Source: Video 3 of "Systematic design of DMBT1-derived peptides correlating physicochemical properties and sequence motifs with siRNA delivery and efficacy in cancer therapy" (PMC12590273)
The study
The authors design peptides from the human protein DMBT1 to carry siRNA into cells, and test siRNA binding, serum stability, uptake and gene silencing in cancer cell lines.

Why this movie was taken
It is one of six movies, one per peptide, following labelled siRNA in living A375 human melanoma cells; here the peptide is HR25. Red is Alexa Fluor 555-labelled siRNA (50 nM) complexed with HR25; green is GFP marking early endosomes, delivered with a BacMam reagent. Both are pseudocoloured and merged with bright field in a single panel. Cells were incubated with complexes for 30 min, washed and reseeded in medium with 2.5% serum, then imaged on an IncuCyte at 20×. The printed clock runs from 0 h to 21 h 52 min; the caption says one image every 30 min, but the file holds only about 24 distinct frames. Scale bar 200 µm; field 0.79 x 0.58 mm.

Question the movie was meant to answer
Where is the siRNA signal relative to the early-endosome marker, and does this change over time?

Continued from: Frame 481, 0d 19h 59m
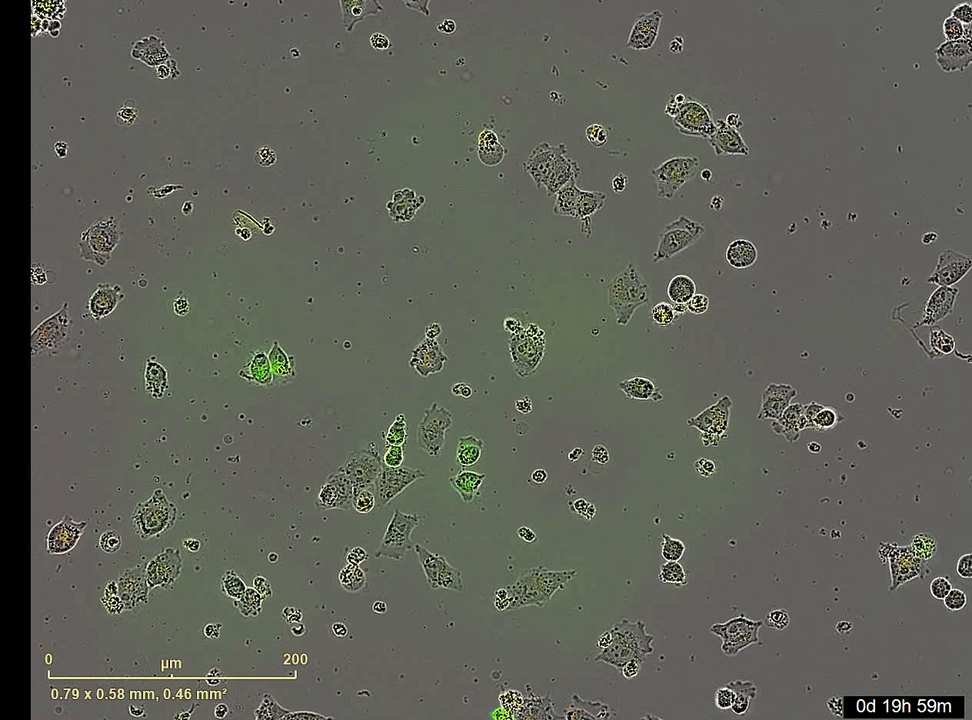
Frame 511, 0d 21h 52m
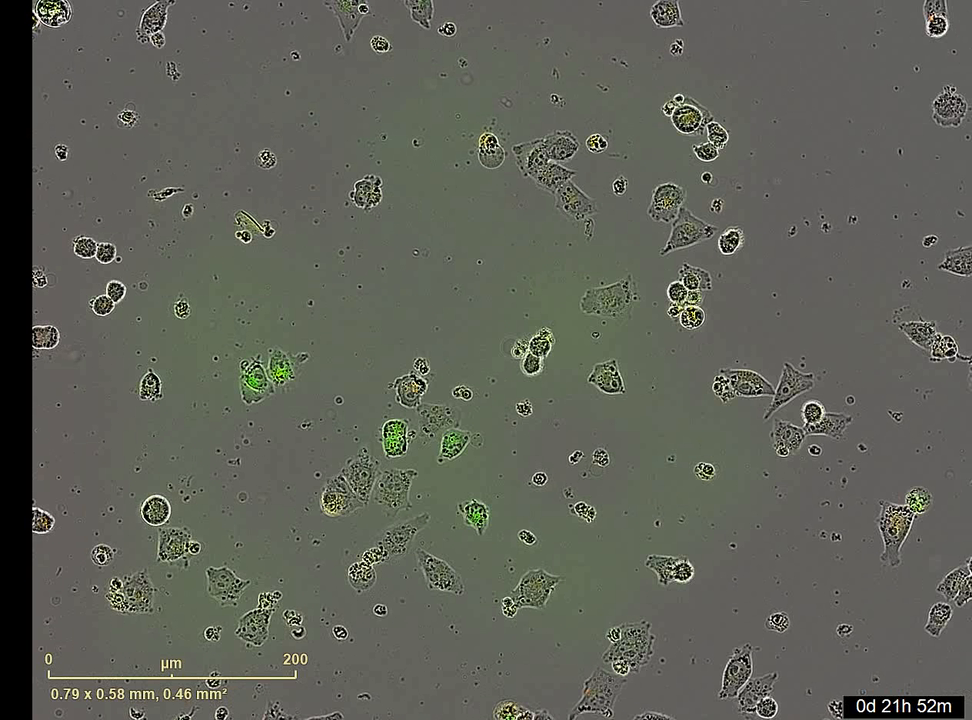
The melanoma cells are still dividing at nearly 22 h, and siRNA-loaded cells are among them. Two siRNA-positive neighbours near the left edge have each been replaced by two touching round cells, so both probably divided, although little siRNA is visible in these daughters. A loaded cell near the top has rounded with its cargo retained, probably entering mitosis, and a cell at the lower left is now a smooth sphere.

The GFP-positive daughters are spreading. One pair stays close, each cell with early-endosome marker near its centre and one with siRNA-like specks among it, and the other pair has moved about 65 µm apart. The doubtful third pair now forms one compact, barrel-shaped body. This weakens the fragmentation reading, but could be tightly pressed daughters or failed cytokinesis.

The siRNA-rich cell beside the GFP-bearing granular body has elongated while keeping its perinuclear patch. Almost all remaining siRNA signal now coincides with marker-channel signal at this resolution, so the remaining cargo still looks vesicular and probably lies in or near marker-bearing compartments. Dead granular bodies are also bright in both channels, so autofluorescence may supply part of the overlap, and siRNA that has escaped and spread thinly would not be visible.

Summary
HR25 complexes brought siRNA to A375 cells during the 30 min incubation, and faint siRNA signal already lay over some cells at 0 h. It strengthened over the next hours, and by 3 h 20 min several spread cells held compact patches beside the nucleus, as expected if endocytosed vesicles move inward and mature. Bright early-endosome marker was confined to a few cells, but weaker marker-channel signal built up on the siRNA patches of many others.

The cells attached, crawled and divided. A loaded cell divided by 1 h 6 min, further loaded cells probably at about 2–5 h and 8–10 h, a GFP cell at about 4–5 h, and many more from about 11 h onward. Three GFP cells rounded by 16 h 41 min; at least two had divided by 19 h, with marker in both daughters. Some loaded cells instead shrank into granular bodies and probably died.

siRNA patches weakened after about 6 h, yet some perinuclear patches persisted to nearly 22 h. Dilution by division probably contributed. Bleaching may explain much of the rest, since an immobile fluorescent fibre lost about a third of its signal in the same channel; degradation and export are not excluded. No diffuse cytosolic siRNA was evident.

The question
At this resolution siRNA and the early-endosome marker came to overlap. Marker-channel signal accompanied about 9% of the siRNA area at 0 h, a quarter at 3 h 20 min, half at 5 h, two-thirds at 13 h and 96% at 21 h 52 min; shifting one channel by 30–40 µm left 3% or less. The fibre's marker-channel signal did not rise, so display gain is not the cause. In the HE25 movie, where siRNA was brighter, this share also rose, from about a third to over a half. In the TDHR movie, with almost no siRNA signal, patches bright in both channels were about fifteen times scarcer.

The likeliest reading is that siRNA stayed in perinuclear vesicles while marker expression rose and labelled them or close neighbours, rather than siRNA moving back into early endosomes. Lysosomal autofluorescence is a real alternative: elsewhere it spans many channels and confounds cargo measurements (PMC10624656), and dead bodies here are bright in both. Escape cannot be judged, because thinly spread cytosolic siRNA would be invisible.

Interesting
1. Marker-channel signal appears on siRNA patches hours after the patches form. Late BacMam expression, marker retained on cargo-swollen compartments, or autofluorescence could each do this. Confidence in the rise is high, in its cause low. Stain EEA1, LAMP1 and GFP at 1, 5 and 20 h, with loaded cells lacking BacMam and BacMam cells lacking siRNA.

2. The two GFP sisters rounded again by 16 h 41 min, about 12 h after their probable birth, but then diverged: one divided by 19 h, while the other was still round and ended as a barrel-shaped body. This could be mitotic delay or failed cytokinesis. The divergence is clear, its cause is not. Image H2B and tubulin reporters every 5 min, with and without HR25-siRNA.

3. Loaded cells either divided or collapsed, including one that rounded, briefly extended processes, rounded again for hours, then blebbed and condensed. Dose-dependent toxicity is possible, but unloaded granular bodies, also present in the TDHR movie, make reseeding stress equally plausible. Confidence in cell loss is moderate, in a cargo effect low. Track starting dose against fate with a caspase reporter, using peptide-only, non-targeting siRNA and untreated controls.

